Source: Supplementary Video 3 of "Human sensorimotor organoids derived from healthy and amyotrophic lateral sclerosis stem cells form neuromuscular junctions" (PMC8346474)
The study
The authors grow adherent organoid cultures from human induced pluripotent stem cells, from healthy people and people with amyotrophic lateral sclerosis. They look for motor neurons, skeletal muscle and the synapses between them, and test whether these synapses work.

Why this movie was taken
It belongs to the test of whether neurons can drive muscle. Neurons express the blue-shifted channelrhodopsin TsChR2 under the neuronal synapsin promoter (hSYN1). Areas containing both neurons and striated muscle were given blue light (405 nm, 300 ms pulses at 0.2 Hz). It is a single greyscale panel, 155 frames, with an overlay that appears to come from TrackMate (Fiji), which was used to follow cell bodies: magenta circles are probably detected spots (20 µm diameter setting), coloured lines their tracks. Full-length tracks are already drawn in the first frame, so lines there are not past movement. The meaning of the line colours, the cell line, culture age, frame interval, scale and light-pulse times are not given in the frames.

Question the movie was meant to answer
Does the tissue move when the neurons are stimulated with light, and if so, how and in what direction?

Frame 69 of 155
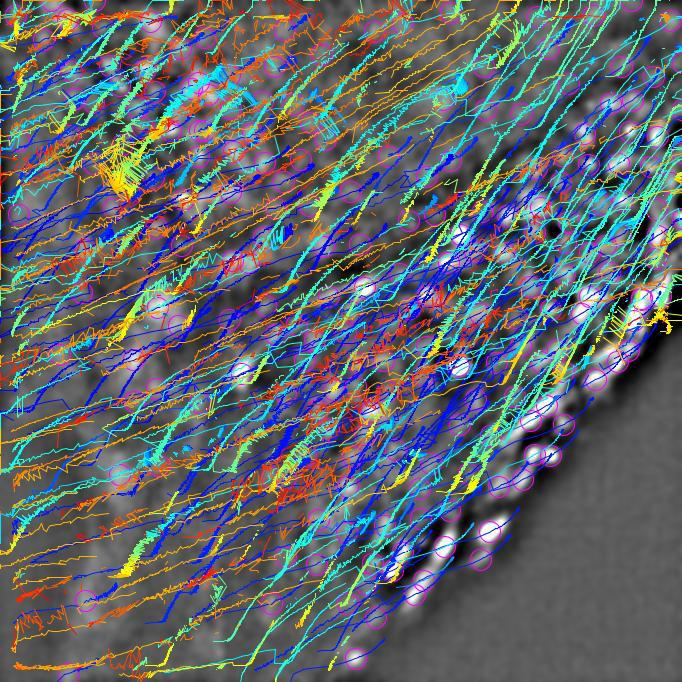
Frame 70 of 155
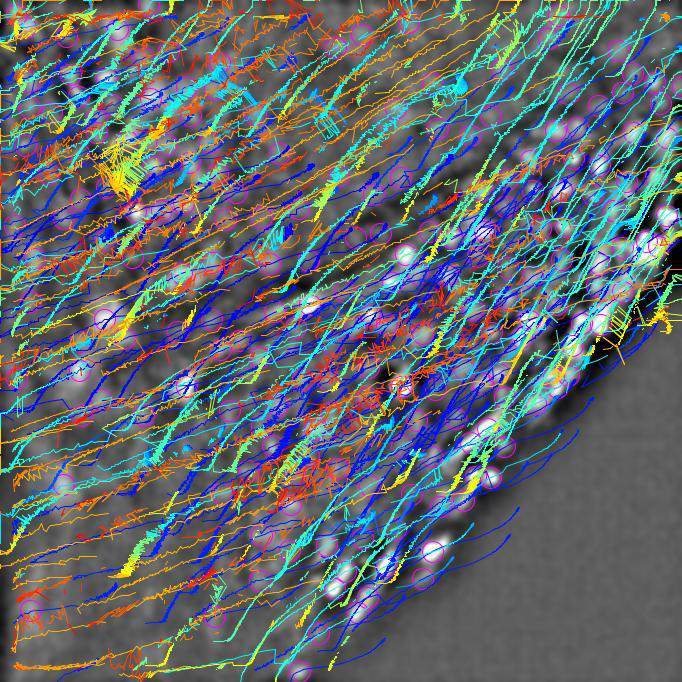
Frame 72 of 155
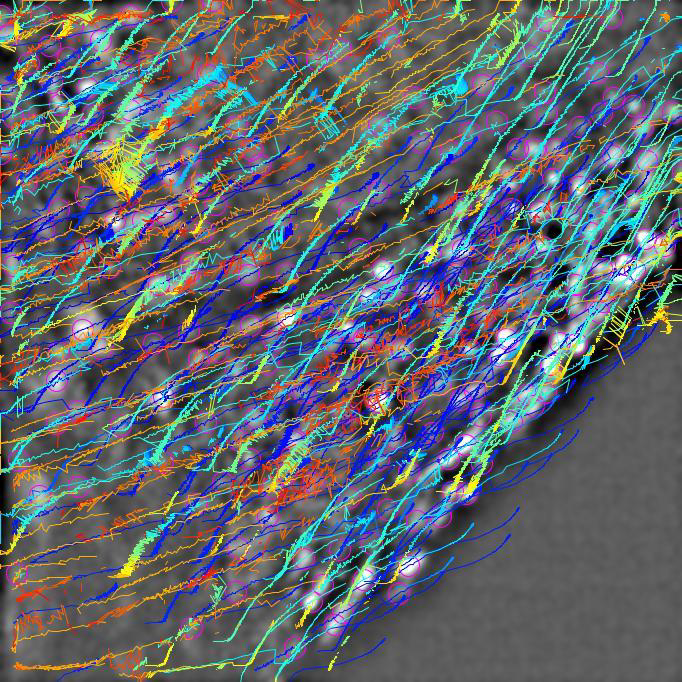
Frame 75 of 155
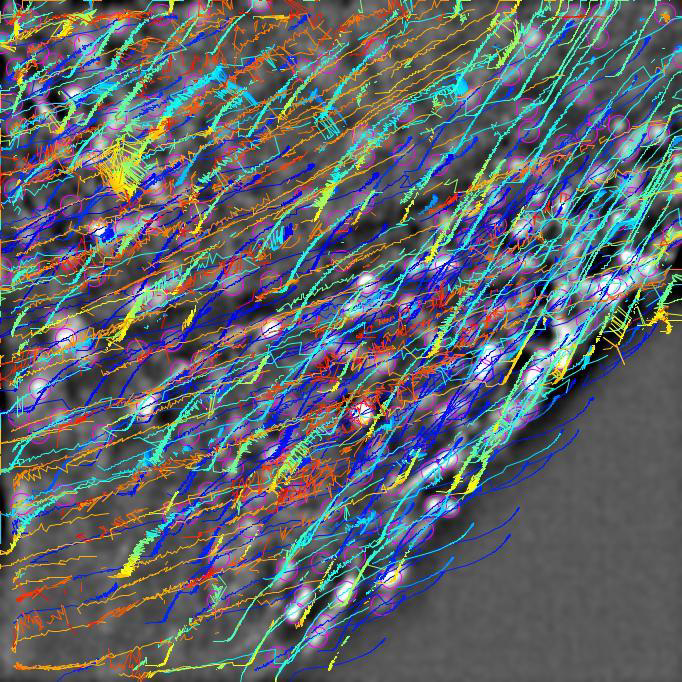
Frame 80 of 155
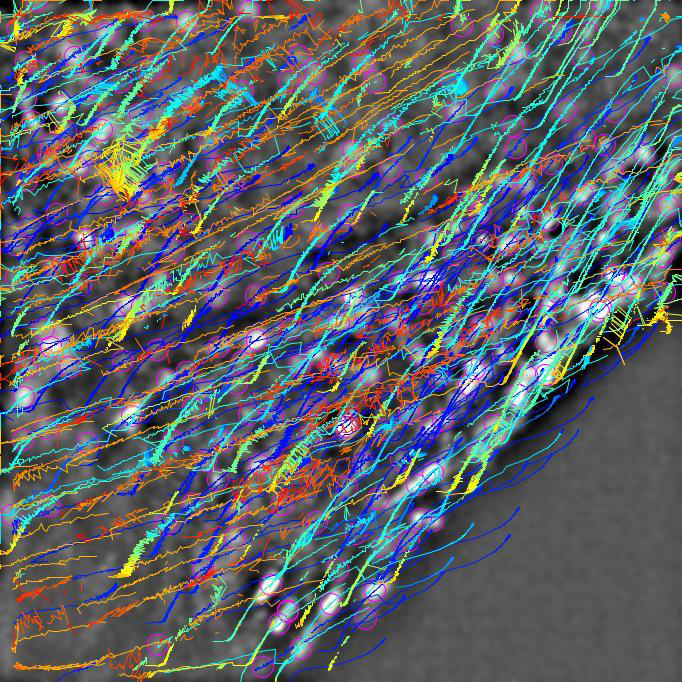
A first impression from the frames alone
Two one-frame jumps 73 frames apart, possibly with unrecorded time inside each. In the frames, cell bodies jump about 2.4–3 spot diameters at frame 70 and about 2 to over 4 at frame 143, while steps just before and after are far smaller and point broadly the same way. Each jump is worth roughly four to five frames of travel at the adjoining faster speed. Inference: frames may be missing there, for example blanked during a 300 ms pulse. If the jumps follow consecutive 5 s pulses, a frame lasts about 70 ms and a pulse about four frames, close to the apparent gap. The jumps could then be hidden pulse markers, the timing evidence the movie otherwise lacks. Against this, motion starts before both jumps, and two events cannot establish a period.

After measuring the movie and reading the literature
Movie skips frames at its two big jumps
The two sudden leaps of the muscle sheet are very probably places where the movie we have lacks a few frames that the authors' tracking software did see, so they reflect how the movie was made and are not evidence of when the light pulses came.

The movie shows a sheet of cells sliding in a test of whether light-driven neurons move muscle. Motion is smooth except for two leaps. Following TrackMate's circles, the median cell moved 8.6 px into frame 69, 60 px into 70 and 14.6 px into 71; later 4.1 px into 142, 69 px into 143 and 20.5 px into 144. The leap sizes rest on 31 of 133 and 21 of 136 spots, which agree closely. Both leaps are real.

The decisive record, camera timestamps, is unavailable. The overlay offers a substitute: tracks were drawn over the whole movie, so they show where the tracker saw cells even in frames we lack. Tracks run on past the last shown position before each leap and start ahead of the first shown position after it: 106 of 132 cells after 69, 103 of 139 before 70, 90 of 136 after 142 and 84 of 143 before 143. The same test turned sideways gives 16-54 cells. Linking only the displayed spots reproduces no such stubs. At the second leap 0 of 33 matched cells has a line along the whole direct path, so one long link is excluded. At the first leap 14 of 41 do, which is ambiguous; there the case leans on bent lines in 2 of 2 edge cells and on the stated 20 µm link limit, about one circle diameter. I conclude that analysed frames are missing at both leaps. About three each is inference, not a count.

Do the gaps mark light pulses? That is untested, and the indirect evidence is unfavourable. Creep starts about frame 59 with acceleration over 66-69, and again at 142, before each gap. The outer hidden frames contained detectable cells. There is no background flash. A stub also follows frame 154 in 81 of 116 cells, against 36-51 sideways, suggesting a third gap only 12 frames after the second. Loss in export, encoding or decoding where the picture changes fastest is a plausible alternative without direct proof; Movie 2 as decoded is also unevenly timed. The 5 s match assumes a frame rate, and Fig. 5d fits more than one clock.

The paper calls the contraction 'immediate', but the parts examined give no frame rate, pulse times or omitted frames. Later work on a similar system links each pulse to a contraction and blocks it with curare (PMC10730704). Latency, peak speed per shown frame and pulse period should not be read from this file. Whether the sheet contracts, is pulled or is moved is also left open, as most motion is uniform translation.

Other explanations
(a) The gaps are light pulses (frames removed during 300 ms), so the jumps mark pulses. Needed test: trigger log; cannot be run. For: about 3 frames at about 66 ms would give a 4-step gap of 0.26 s, and 73 shown steps plus about 3 would be 5 s. Against: outer hidden frames contained detectable cells, so those were not blanked; the sheet creeps from about 59 and accelerates over 66-69, and at 142, before the gaps; no flash; a stub after 154 (81 of 116 cells, controls 36-51; chance links in that direction only 4 of 128) suggests a third gap 12 frames after the second, off a 5 s schedule. The 5 s match assumes the frame rate. About 10%.
(b) Frames lost in export, encoding or decoding where the picture changes most. Untested. For: the likely gaps sit at the sharp peaks of frame difference, 70, 143 and 155, though a gap inflates that number itself; Movie 2 has uneven timing. No direct codec evidence. About 50%; other causes such as deliberate or accidental trimming take about 32%.
(c) Complete frames and a truly fast one-frame twitch. For: speed rises before and falls after; 14 of 41 first-jump chords are covered. Against: stubs, simulation, 0 of 33 chords at the second jump, bends, link cap. About 5-8%.
(d) Dish or stage movement as cause of the translation. Compatible with missing frames. For: motion is largely uniform, and the stationary dark spot looks like dust in the optics (inference). Against: significant changing gradients. Not excluded.
(e) Chance mislinks making the stubs. Rejected at both jumps by simulation and after 154 by the link directions.

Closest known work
PMC8346474 (opened): source paper; same movie and stimulus, no time axis, no mention of omitted frames in the parts read.
PMC8442926 (opened by keyword; nearest for light-timed contraction): human myofibers driven by ChR2 motor neurons, PIV velocity on 2-s 10 frames/s bright-field video with the 500 ms light window shaded. Same kind of experiment; differs by showing pulse timing, and the passages read report no missing frames.
PMC10730704 (opened by keyword): human neuromuscular junction model with hSYN:ChR2; every 470 nm pulse gave a concomitant contraction, blocked by curare; bright-field contraction analysis with MuscleMotion. It has the pulse-contraction link and synaptic control that this movie lacks.
PMC7670479 (search listing only, not opened): TrackMate workflow.
No search result described missing frames recovered from a track overlay. Dropped video frames are commonplace (established knowledge). What is left as new is a caution about this one movie file.

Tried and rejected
Raw frame differences: dominated by compression and overlay, but peak at 70, 143 and 155. Free-edge offset voting failed after frame 143, when few edge circles remain; replaced by local consensus. Colour-based line trace was too coarse; replaced by a brightness trace. An early reading that the track was one straight chord across the first jump was dropped after that trace, but it keeps some support (14 of 41 chords covered). Fig. 5d as an absolute clock: rejected, since more than one frame interval fits. Light flash in the empty corner: none. Counting hidden frames: failed, because mid-gap ridges are weak. Reading timestamps: no movie file in the sandbox.

